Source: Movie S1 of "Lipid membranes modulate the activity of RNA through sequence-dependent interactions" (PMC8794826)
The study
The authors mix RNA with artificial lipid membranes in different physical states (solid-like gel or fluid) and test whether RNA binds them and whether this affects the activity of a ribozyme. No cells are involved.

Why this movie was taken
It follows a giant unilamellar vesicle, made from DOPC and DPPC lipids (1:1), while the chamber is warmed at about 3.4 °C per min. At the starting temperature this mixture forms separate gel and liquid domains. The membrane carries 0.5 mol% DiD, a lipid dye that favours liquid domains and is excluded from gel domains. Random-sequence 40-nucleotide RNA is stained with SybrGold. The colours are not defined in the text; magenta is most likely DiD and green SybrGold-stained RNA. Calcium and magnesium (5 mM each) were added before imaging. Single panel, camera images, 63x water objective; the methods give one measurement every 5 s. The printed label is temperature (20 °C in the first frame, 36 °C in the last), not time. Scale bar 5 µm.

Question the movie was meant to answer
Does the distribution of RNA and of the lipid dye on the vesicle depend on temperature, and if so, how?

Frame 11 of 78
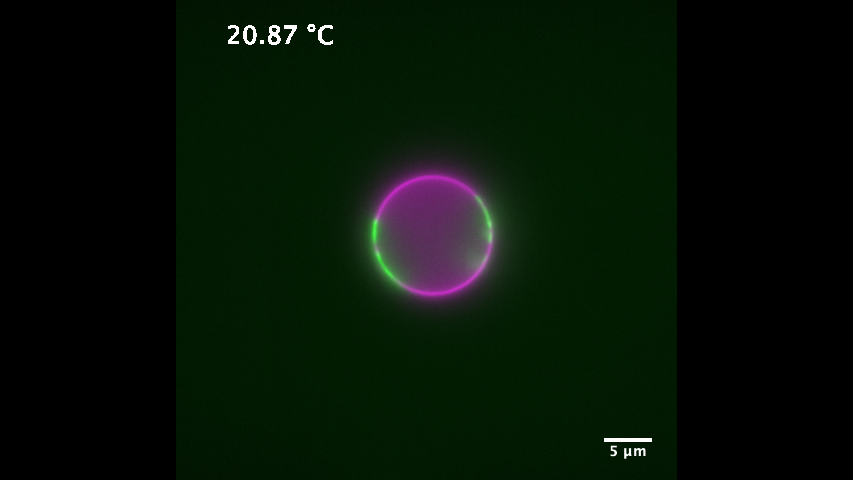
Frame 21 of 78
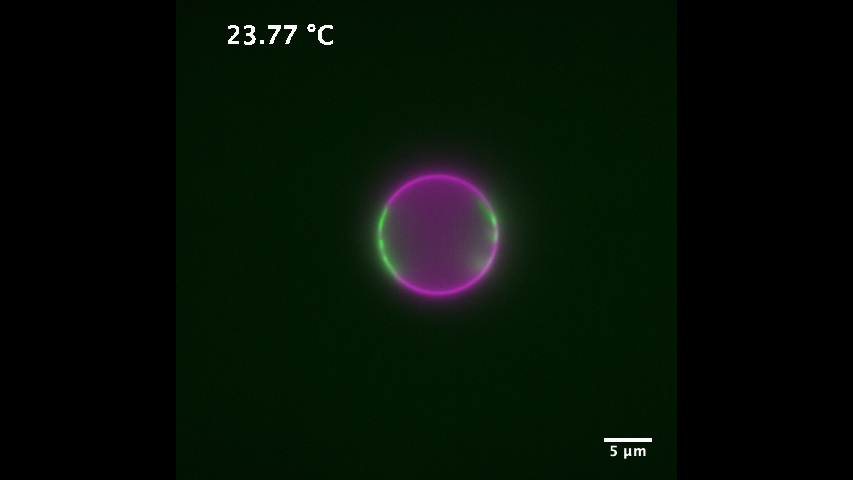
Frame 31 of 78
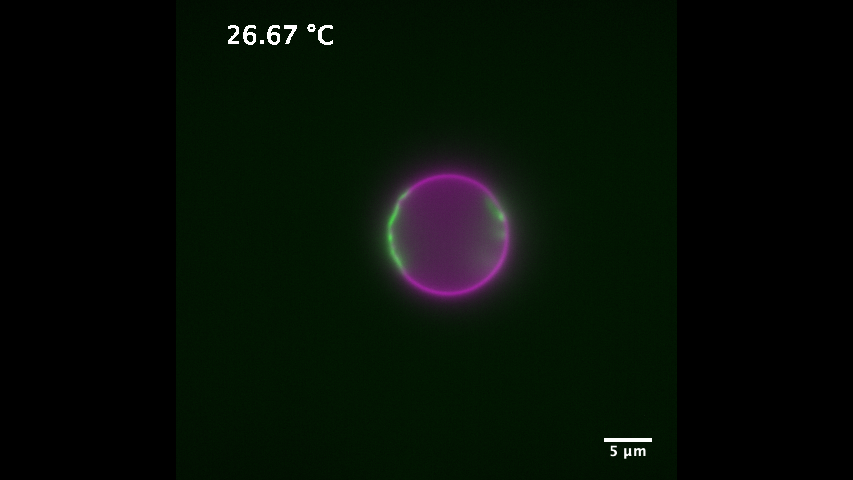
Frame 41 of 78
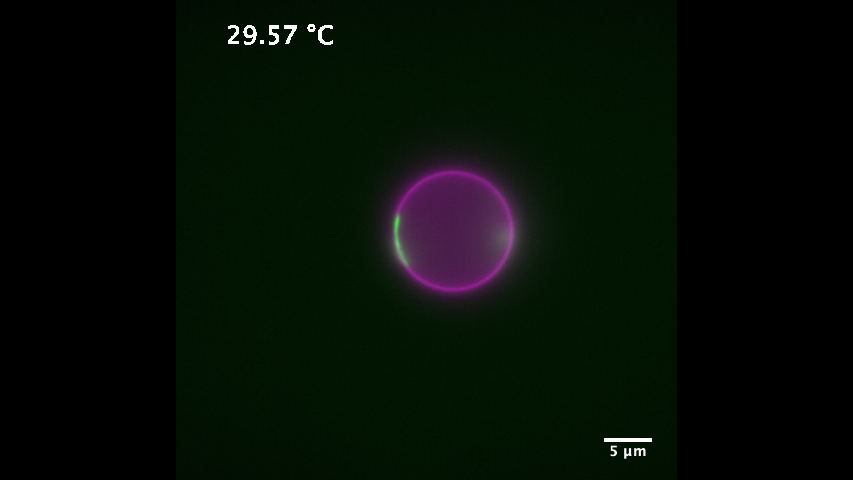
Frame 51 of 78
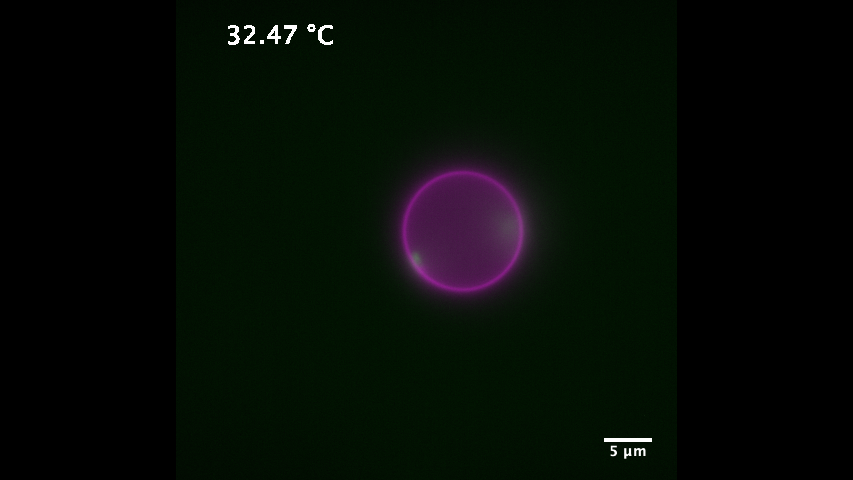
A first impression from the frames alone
RNA-bearing gel softens internally while its RNA stays bright. Seen: DiD inside the RNA arc rises from about a third of the liquid level at 20 °C to about 0.53 at 26.7 °C and two-thirds near 29.6 °C (notes), while RNA per length of surviving arc stays bright and becomes beaded. RNA loss and DiD entry are therefore not simple mirror images. Inference: fluid seams open between gel plates that keep their RNA, or RNA stays transiently on partly disordered membrane, or tilt blurs liquid membrane into the arc. The first two differ in whether binding reads local gel order all-or-none.

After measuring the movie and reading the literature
Lipid dye enters warming gel before RNA leaves
On one vesicle warmed from 20 to 31 °C, a dye that marks fluid membrane reappears in the RNA-coated solid arc well before the RNA signal drops, most strongly in narrow pieces of the arc, and one vesicle at camera resolution cannot tell whether the solid softens or breaks into pieces too small to see.

What is missing comes first: there is one vesicle and one heating run, with no order probe, z-stack or held temperature, so the cause cannot be settled.

The observation holds. The membrane starts with gel patches that carry stained RNA and exclude the dye DiD. As it warms, median DiD in the main RNA arc rises from 0.22 of the liquid level at 20 C to 0.59 near 28 C, while total arc RNA does not fall. Normalising within each frame removes bleaching, and the liquid rim does not broaden.

The change is uneven. Following single RNA peaks with rotation correction gave six usable tracks. DiD rose significantly in 4 of 6, and in 3 of those 4 RNA did not fall significantly; in the clearest, DiD went from 0.13 to 0.85 with RNA 126 to 122. In the fourth RNA fell from 134 to 99. Bright RNA peaks with DiD above half the liquid level numbered 0 of 24 at 20 C and 17 of 27 at 26-28.6 C. The widest plate remained DiD-poor to about 28 C and melted near 31 C. From 28.7 C an object brighter in DiD than liquid membrane contaminates the arc.

Two accounts compete. In the ordinary one, plates shrink and split below the resolution of the camera and RNA stays on the remaining gel. Fine DiD-RNA opposition, the loss of dark arc and the higher DiD of narrow peaks favour it. Against it, plates gain DiD faster than seams do, and blur of intact plates cannot give such high DiD without also dimming RNA. RNA would have to become denser on shrinking gel. In the other account, RNA persists on partly disordered membrane. The three tracks fit, but in the cooling movie one narrow peak shows RNA 84-95 with DiD 0.50-0.56 at steady 20 C, and patches differ in the same frame, so optics or patch differences can produce the same reading. I put these at about 50% and 25%, with 20% for optics alone.

The paper reports that heating abolishes RNA enrichment; its Fig. 2B displays bright RNA arcs on a nearly continuous DiD rim at 28 C without comment. DNA on melting DPPC vesicles also turns patchy before leaving (PMC8154537). What is left is a plate-level lag between dye entry and RNA loss, seen once. Confocal imaging held at 26-30 C, with an order probe and directly labelled RNA, would decide.

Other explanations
(a) Softening with RNA kept on partly disordered membrane, about 25%. For: the track with DiD 0.13 to 0.85 at constant RNA; plates gaining more DiD than seams; even the widest plate gaining DiD. Against: S2 at steady 20 C has one narrow peak with RNA 84-95 and DiD 0.50-0.56 in 3 of 3 frames checked, and patches at DiD 0.35/RNA 92 beside 0.06/79, so the mixed reading does not need heating; width dependence.
(b) Optics: tilt, limited plate height in a thick widefield section, rotation, sequential channels, about 20%. For: plates rotate, frame 33 blurs transiently, right flank patches out of focus, S2 patch differences. Against: constant DiD rim width, steady trend over 37 frames, RNA not diluted. Not excluded without z-stacks.
(c) Extra DiD-bright membrane: shown from frame 38 on; unlikely before, since the median share of arc pixels above 1.1x liquid is 0 in every bin below 28.6 C. About 5% for the main trend.
(d) Bleaching or display scaling: unlikely, same-frame ratio.
(e) Slow RNA exchange: in S2 RNA on a dark patch grows 63 to 79 while at 20 C, and dark patches at frames 47-53 carry 30-39. Compatible with (a) or the mosaic; the intensity jump at frame 54 leaves exposure or focus change open.

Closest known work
Nearest, opened: PMC8154537 (passages): short dsDNA with Mg on DPPC giant vesicles; above melting the coat becomes patchy, then detaches gradually; reversible, no significant hysteresis, desorption within seconds. Same: nucleic acid leaves melting gel via a patchy stage. Differs: DNA, single lipid; no liquid-phase dye tracked against it in the passages read. Left as new: RNA, two-lipid vesicle, dye entry ahead of RNA loss within individual plates, n=1. Its lack of hysteresis argues against slow exchange as a general rule. Also opened: PMC8794826 (source); PMC12113313 (review: RNA binding gel > ripple > raft > fluid, released on warming, so retention on partly ordered membrane is plausible); PMC11719626 (simulations: RNA prefers gel to fluid); PMC3614652 (calorimetry of nucleic acid-Mg-PC, higher second melting peak); PMC5859178 (gel-fluid vesicles with dye-excluding domains, no RNA).

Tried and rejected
My first reading, that plates keep excluding DiD and only seams open, was narrowed: tracking individual peaks went against it. Uniform two-state mixing line: sum index about 1.0-1.2 to 28.4 C only when RNA density is refitted per frame, 90th percentile up to 1.5 already at 20 C. Channel shift plus RNA blur: r improves to -0.97 / -0.94 at 20 / 26.7 C, only -0.83 / -0.88 near 28 C. Two-state blur simulation: cannot reach the observed narrow-plate DiD. Progressive defocus: DiD rim width flat. Right flank as repeat: DiD 0.31-0.36 already at 20 C and partly out of focus, inconclusive. Not run because no data: z-stack tilt correction, order imaging, directly labelled RNA, second heating run.

